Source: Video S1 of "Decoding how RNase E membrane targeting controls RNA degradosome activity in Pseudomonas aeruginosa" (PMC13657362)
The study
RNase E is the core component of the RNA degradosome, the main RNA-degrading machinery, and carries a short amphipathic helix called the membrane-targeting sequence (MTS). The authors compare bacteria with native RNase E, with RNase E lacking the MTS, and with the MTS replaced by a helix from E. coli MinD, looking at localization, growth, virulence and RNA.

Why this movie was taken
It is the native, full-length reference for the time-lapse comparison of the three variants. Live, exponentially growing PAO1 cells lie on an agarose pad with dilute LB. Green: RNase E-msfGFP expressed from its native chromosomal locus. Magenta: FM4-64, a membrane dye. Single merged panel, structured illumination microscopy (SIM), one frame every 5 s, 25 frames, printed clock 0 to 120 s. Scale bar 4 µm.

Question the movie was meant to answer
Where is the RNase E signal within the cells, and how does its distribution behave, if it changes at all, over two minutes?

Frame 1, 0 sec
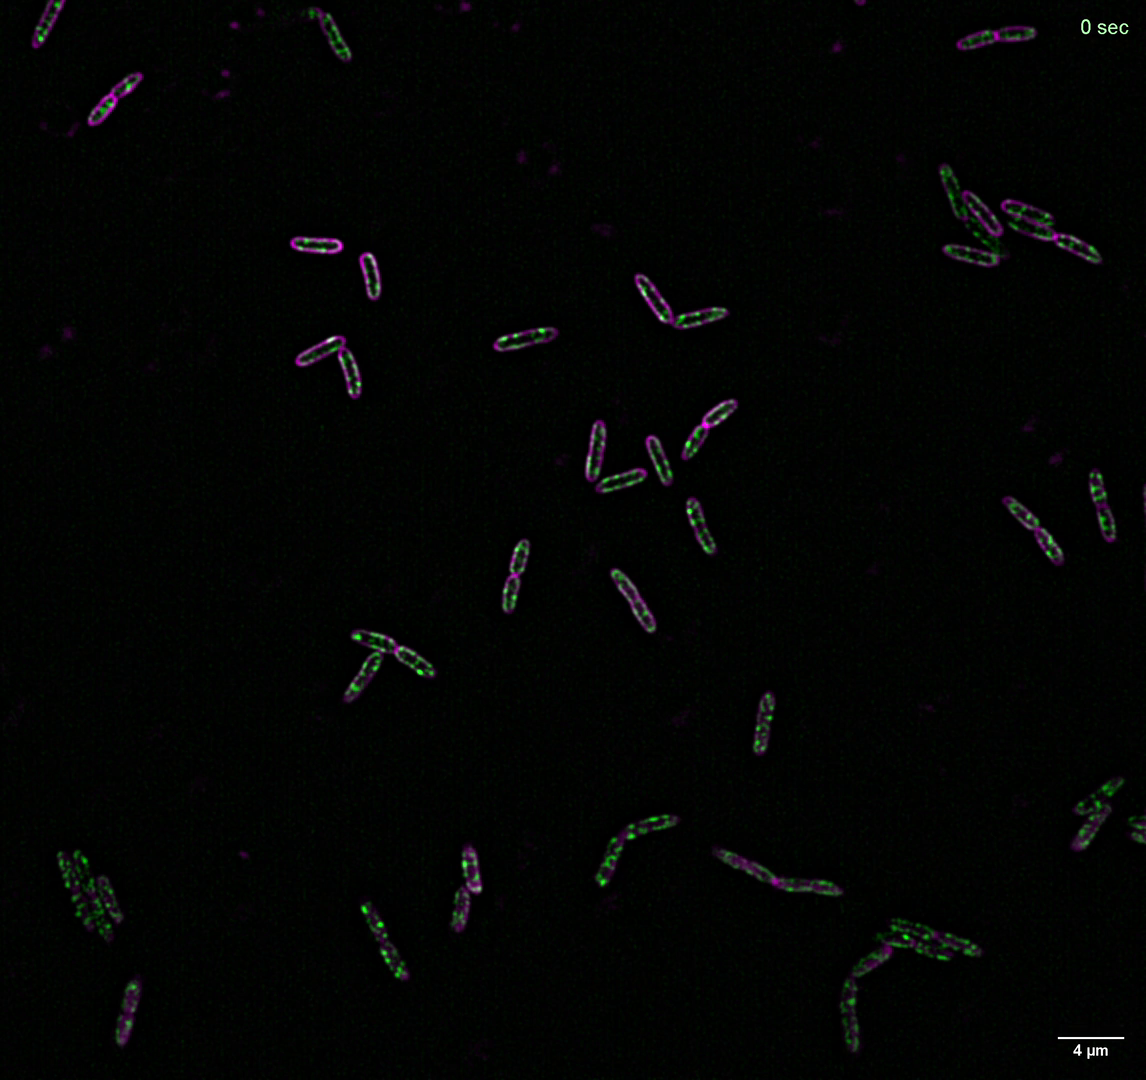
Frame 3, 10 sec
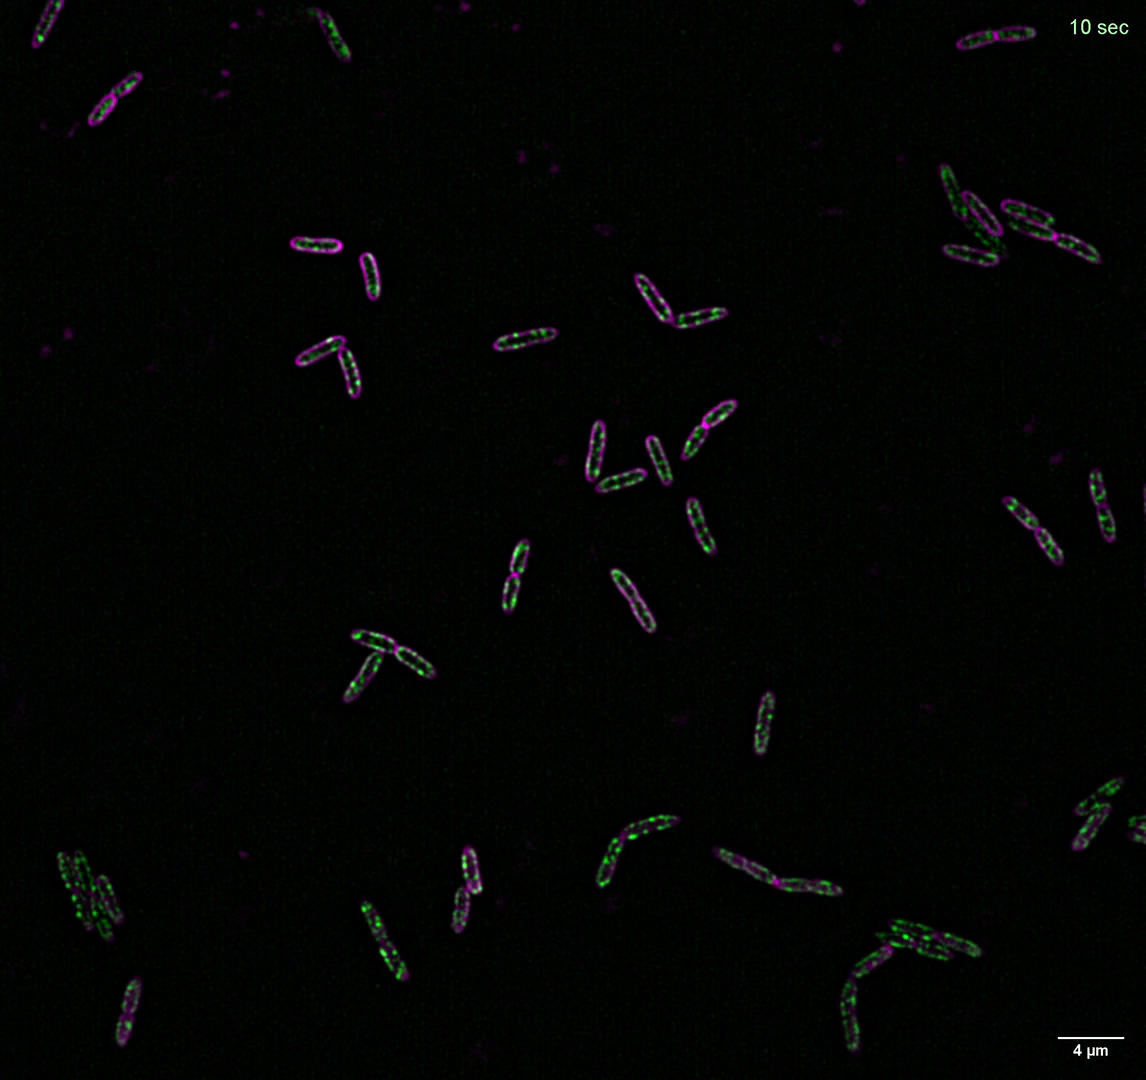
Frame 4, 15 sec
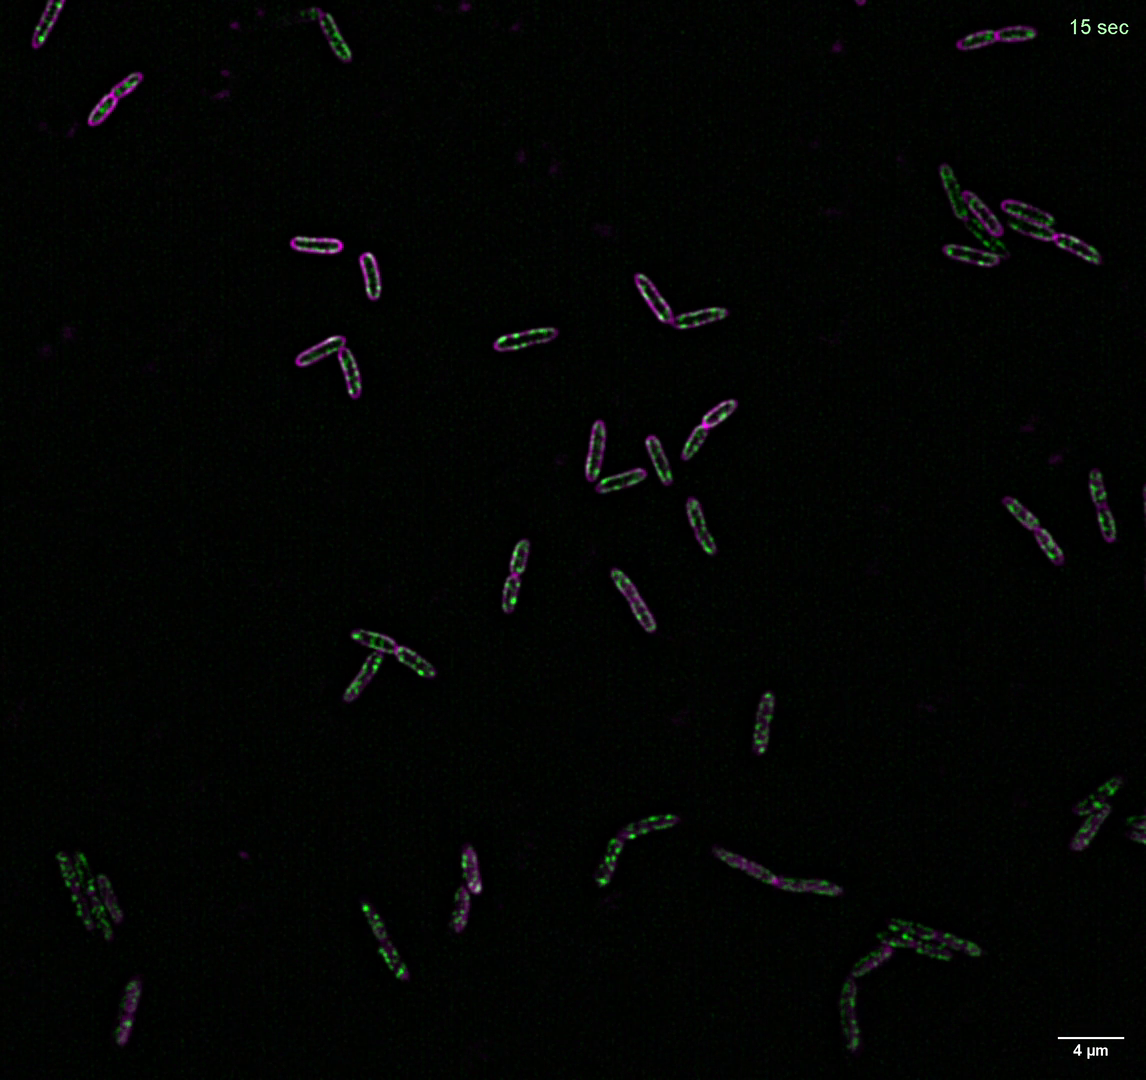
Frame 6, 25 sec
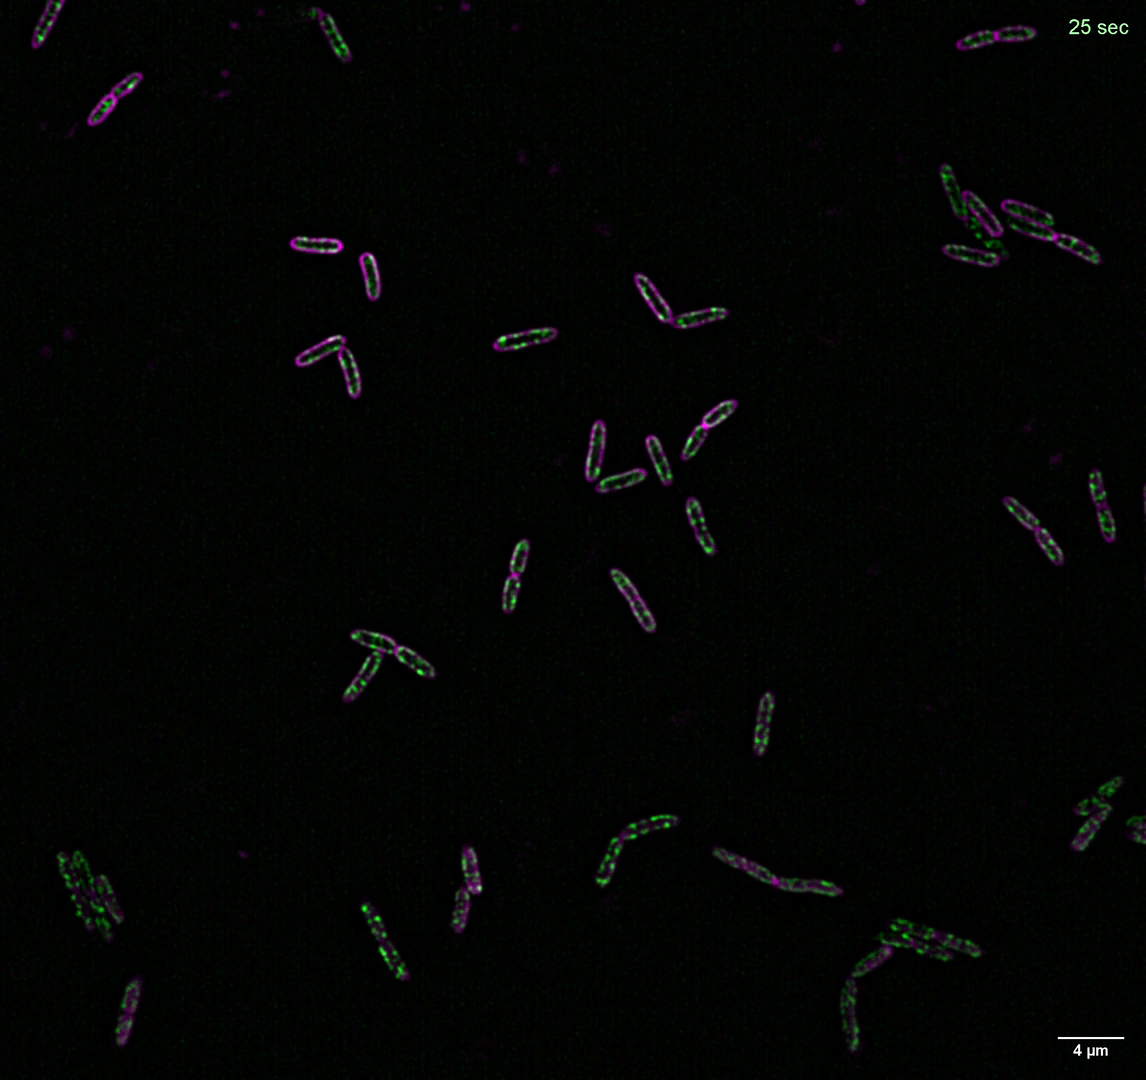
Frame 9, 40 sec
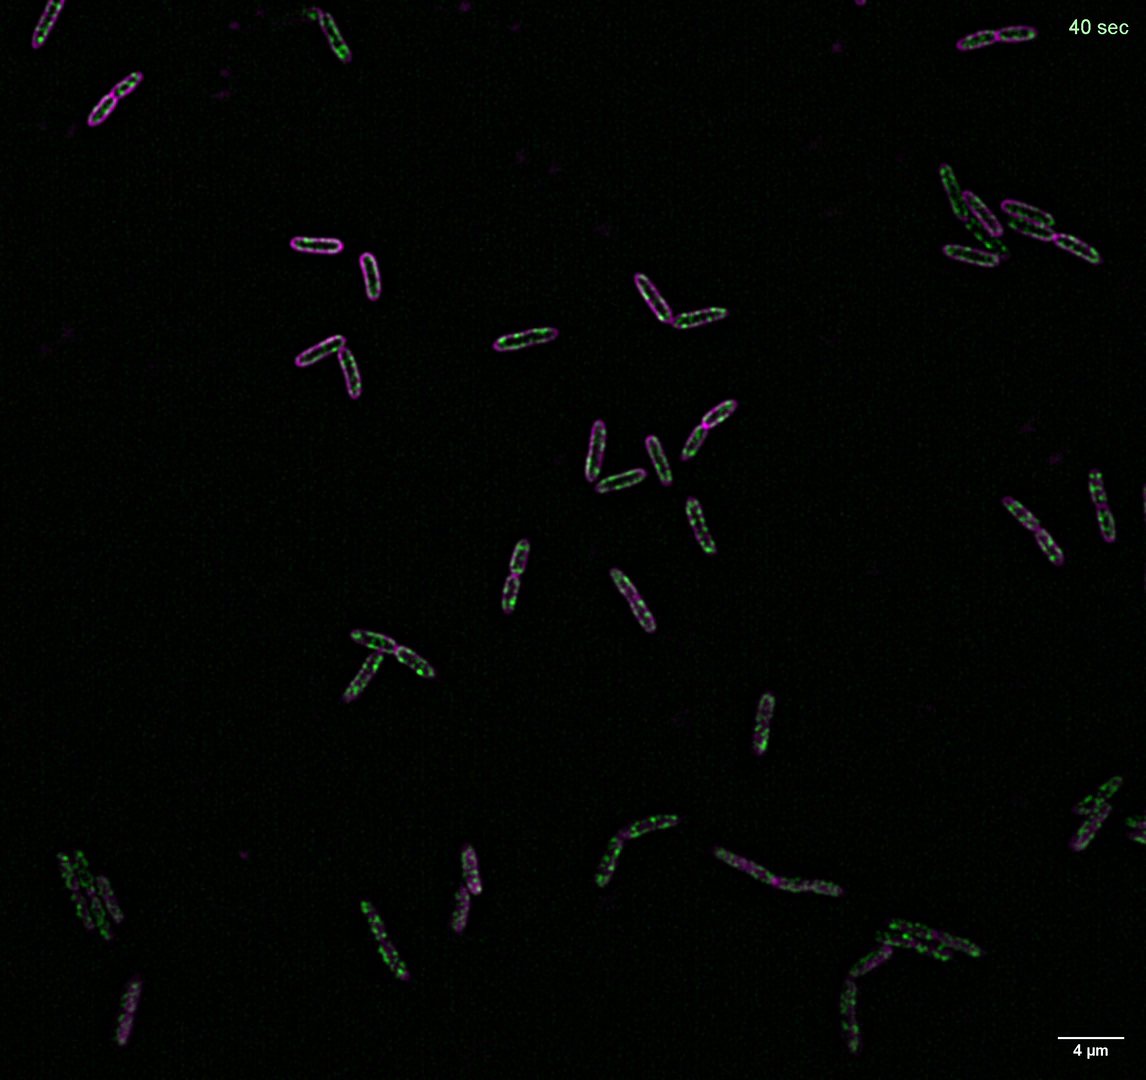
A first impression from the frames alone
Fixed RNase E sites coexist with foci that turn over within seconds in the same cell. Seen: the focus near the outer tip of the right-hand cell is at the same place from 0 to 120 s, while weaker foci along that cell's sides change between 5 s frames. The same cell has one focal plane and one expression level, so a whole-field cause does not easily explain both behaviours. Established: RNase E clustering in PAO1 depends on RNA (PMC11964227). Inference: there may be two populations, a diffusing one and one retained at particular sites by abundant or slowly degraded RNA, by partner proteins, or by a membrane feature that keeps re-recruiting the enzyme. The background does not predict such a wide spread of lifetimes.

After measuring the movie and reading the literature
A few native RNase E spots stay put
In bacteria whose RNA-degrading enzyme RNase E usually forms spots that come and go within seconds, 17 of 481 spots (about 1 in 28) could be followed through two minutes, and this movie cannot tell whether they are a separate kind of spot or the bright, slow end of one continuous spread.

What could not be tested comes first. Nothing here separates retention of molecules from refilling of a site, or tests RNA, partner proteins or membrane features as anchors. Figure 3 of the paper, which shows this experiment, could not be opened.

What is seen: native RNase E usually forms membrane foci that turn over in seconds. In the cell named by the first reader, an outer focus stays within about 18 nm rms for 25 of 25 frames while spots on the far wall and at the tip rise and fade. Focus, drift and bleaching do not explain this. It is not a two-way split even there: one septal focus also lasts, and another grows over 20 s and then stays. The lower-left rod is weaker, with a hopping maximum and a wandering polar spot.

Across the field, 17 of 481 foci last throughout, rising from none in the dimmest quarter to 10 of 49 in the brightest tenth. Turnover is not mainly detection flicker: similarly bright foci mostly persist without the membrane helix (66% against 0.8%), though the movies' scaling is not matched. The mixture repeats with the MinD helix, 11 of 187.

Are there two populations? Simulated membrane profiles with one time constant and noise reproduce the falling loss rate with age at fixed brightness. They also match the pooled number of lasting sites, but that count misses the visible mixture in the MinD-helix movie, so it carries little weight. A per-cell test is more informative: it flags 26 of 26 cells without the helix, 5 of 11 with the MinD helix, and 2 of 16 native cells; after correction 0 of 16 native cells remain, against 3 of 11 MinD-helix cells. The chosen focus reaches p 0.06-0.07 and was picked by eye. Against a single class, a two-exponential autocorrelation fits better, and the null misfits the native profile skew. I therefore favour a continuum with a bright, slow tail (about 60%), and keep a rare retained class open (about 25%). The wide spread of lifetimes is shown for this one movie; two populations are neither shown nor excluded.

The paper's text calls native foci rapidly dissolving and describes coexistence only for the MinD-helix variant; its legend's orange arrows may mark static native foci. Nearest outside work is RNase Y in B. subtilis, with mixed mobile and constrained foci; E. coli RNase E foci are reported short-lived. What is left as new is a count. Unclipped sub-second imaging and photobleaching of single bright foci would decide it.

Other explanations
(a) A rare retained class in native cells, about 25%. For: 2 of 16 cells at p 0.008 and 0.018 (0.003 each against a two-time-constant null); better two-exponential fit. Against: 0 of 16 after correction; p rises to 0.076 and 0.144 with each cell's own time constant, though that version is insensitive (1 of 11 MinD-helix cells below 0.025). 
(b) Detection flicker or SIM noise makes weak foci look short-lived: contributes, about 10% as whole cause. Against: at DoG 30-57, 66% of 77 no-MTS foci last 25 frames, versus 0.8% of 121 native foci at 35-54. For: display scaling and raw noise differ between movies, so they are not exactly matched; the fitted native model itself contains 32% frame-uncorrelated variance, which may be noise or sub-5-s exchange. 
(c) Drift, focus loss, bleaching or repeated frames, under 5%. 
(d) Same molecules retained versus site refilled: cannot be told; clipping and the 5-s interval hide exchange. 
(e) Slowly degraded RNA, partner protein or membrane anchor: untested; no such channel in the time-lapse.

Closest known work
PMC13657362 (opened in part): same movie; mixed stalled and dynamic foci stated for MinD-helix, not for native in the text read. 
PMC7029143 (opened in part): nearest outside paper. B. subtilis RNase Y foci of mixed motion, 60% constrained (immobile over 1 s), attributed to RNA substrate. Differs in enzyme, species and time scale. 
PMC4372235 (opened in part): E. coli RNase E, short-lived RNA-dependent foci, massive redistribution in 4 s, kymographs of 3 s. No two-minute foci in passages read. 
PMC8546579 (opened in part): E. coli short-lived puncta; chloramphenicol gives large distinct foci. 
PMC12594526 (opened in part): single-molecule RNase E diffusion with slow and fast subpopulations; not focus lifetime. 
PMC11964227 (opened in part): PAO1 foci need RNA binding and are lost with rifampicin; no focus lifetimes in passages read. 
Left as new: only a count of two-minute foci in native P. aeruginosa (17 of 481, one movie).

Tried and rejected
Drift, bleaching, focus loss, repeated frames as cause. Falling loss rate with age as proof of two classes: reproduced by one time constant plus noise. Pooled count of lasting sites as proof of one class: fails to find the visible mixture in the MinD-helix movie. Own-cell-time-constant null: too insensitive. Two-exponential fit as proof of two populations: fixed cell geometry and pooling of cells can also give it. Profile skew flags MinD-helix (1.06 vs null 0.70-0.96) but not native (0.31, below its null, so the null is imperfect and clipping at 255 may lower it). One earlier surrogate script returned nothing. The right-hand cell was excluded from automatic contours; its hand-drawn contour used a 5-px maximum filter and is not comparable with the others.

